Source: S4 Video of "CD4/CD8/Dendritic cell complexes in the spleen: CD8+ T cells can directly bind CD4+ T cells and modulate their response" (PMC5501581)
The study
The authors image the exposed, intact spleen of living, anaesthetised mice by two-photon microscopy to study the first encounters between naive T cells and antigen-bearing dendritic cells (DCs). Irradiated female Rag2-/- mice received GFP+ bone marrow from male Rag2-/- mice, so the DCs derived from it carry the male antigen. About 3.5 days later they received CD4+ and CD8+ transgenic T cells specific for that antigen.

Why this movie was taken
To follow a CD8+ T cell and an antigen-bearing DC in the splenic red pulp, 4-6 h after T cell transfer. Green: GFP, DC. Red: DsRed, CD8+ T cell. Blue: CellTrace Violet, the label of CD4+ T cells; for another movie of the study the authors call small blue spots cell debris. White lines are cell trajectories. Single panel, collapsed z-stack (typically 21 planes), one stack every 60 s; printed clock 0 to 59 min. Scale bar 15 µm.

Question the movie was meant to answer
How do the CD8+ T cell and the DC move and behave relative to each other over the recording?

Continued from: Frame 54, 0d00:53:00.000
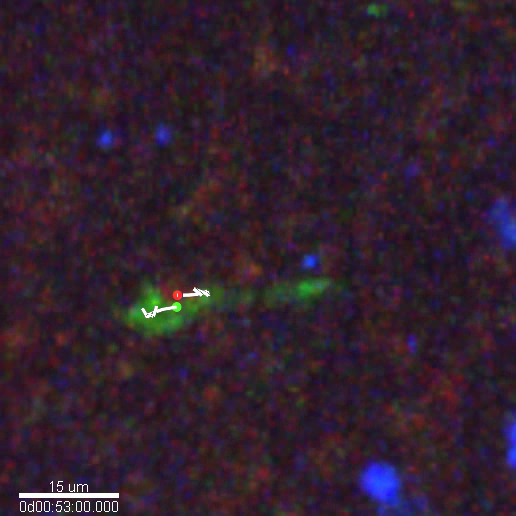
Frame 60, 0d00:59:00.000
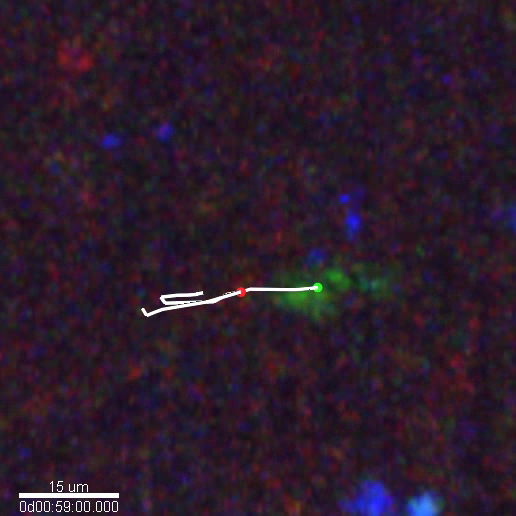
The DC migrates again, moving its body past the CD8+ T cell and into the long dendrite. Its tracked centre travels about 18 µm by 56 min, at up to 7 µm/min, then slows. The GFP centre of the whole cell, strand included, shifts about 13 µm in the same three minutes, so part of the move is cytoplasm transferred into a process already in place. GFP becomes continuous from body to strand as the old body empties, supporting the strand as this DC's leading process. The crescent at 53 min, which I read as cupping, now looks more like the start of this move.

The T cell's track first runs about 2.5 µm the other way, to 54 min. It turns at 55 min, but the DC moves faster, so the gap still widens to almost 17 µm at 56 min. The T cell then follows nearly the same path, covering almost 5 µm in the next minute while the DC's rear retracts close to it; the DC's own marker is missing at 57 min. The gap settles near 11-12 µm, with the T cell a few µm behind visible GFP. An unseen tether could tow it, but crawling along the DC's path fits too. DsRed barely exceeds background at 54-56 and 59 min, so the T cell's position there rests mainly on its track and contact is unproven. Across the hour, the pair repeatedly loosens yet stays associated, with the DC leading both major moves.

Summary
Splenic red pulp lets T cells from the blood meet antigen-bearing DCs. Here a GFP+ DC expected to display male peptide and a specific DsRed+ CD8+ T cell are already associated at 0 min. The T cell slides over the DC until about 6 min. The DC then migrates in bouts (5-19 min), extending a process, filling it with cytoplasm and retracting its rear, while the T cell follows at that rear. The DC slows from 20 min and is largely anchored at 27-48 min, repeatedly extending and withdrawing dendrites; a gap of about 3 µm at 27 min begins to close a minute later as it re-extends. A CellTrace-labelled cell, probably CD4+, approaches at 14-21 min and stays within about 2-5 µm of the same DC until 40 min. At 49-53 min the DC pulls back toward the CD8+ T cell, then moves past it into a long process (53-56 min), its tracked centre travelling about 18 µm. The T cell shifts briefly the other way, then follows, ending about 11 µm behind. This fits durable, probably antigen-dependent adhesion with a mobile contact; TCR signalling and force are unmeasured.

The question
The pair stays associated for the hour, but neither cell is still. The DC leads both major moves and the T cell follows at its rear; while the DC is anchored, the T cell mostly stays beside it. The T cell's track averages about 1.3 µm/min, against about 3 µm/min for CD8+ T cells in the study's antigen-free red pulp movie, taken at a later time. Centre gaps are about 4 µm at 0 min, 11 at 17, 9 at 31, 7 at 44, under 2 at 53, almost 17 at 56 and 11 at 59, much of the variation reflecting DC stretching. The movie answers how they move relative to each other clearly until about 25 min and partly afterwards. Frames at 7-19 min show joint travel best, and 31 and 44 min show retention. Continuous contact, and towing versus crawling, remain unresolved, especially at 27 min and after 53 min, when DsRed is near background. One pair without a matched antigen-negative DC cannot show antigen dependence.

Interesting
1. The DC's rear and the T cell move and pause together (17-21 min). The DC may carry its T cell while migrating, prolonging stimulation. I am moderately confident of the coupling, less so of towing. Membrane labels, faster imaging, T cell F-actin and calcium reporters, and antigen-negative DCs or LFA-1 blockade would test this.

2. A GFP+ strand lies beyond the T cell, on and off along the same line, from about 28 min, and the DC body moves into it only at 51-56 min. A long dendrite may scout and anchor a reversal some 25 minutes in advance. I am fairly confident that the strand belongs to this DC by 51 min, less so earlier; its anchoring role is a guess. Sparse membrane labelling in unprojected stacks and laser cutting of the strand would test it.

3. The probable CD4+ cell closes from over 20 µm to about 3 µm from the DC's edge (14-21 min), stays about 20 minutes, apparently leaves at 41 min, returns at 43-44 min and leaves again. One DC may hold both T cell types near at once, a setting in which CD4+ help could reach the CD8+ T cell through the DC. Confidence is moderate for the proximity and low for contact, because depth is collapsed and cell identity across 40-42 min is uncertain. Three-dimensional distances, MHC class II-deficient DCs and calcium reporters in both T cells would test it.

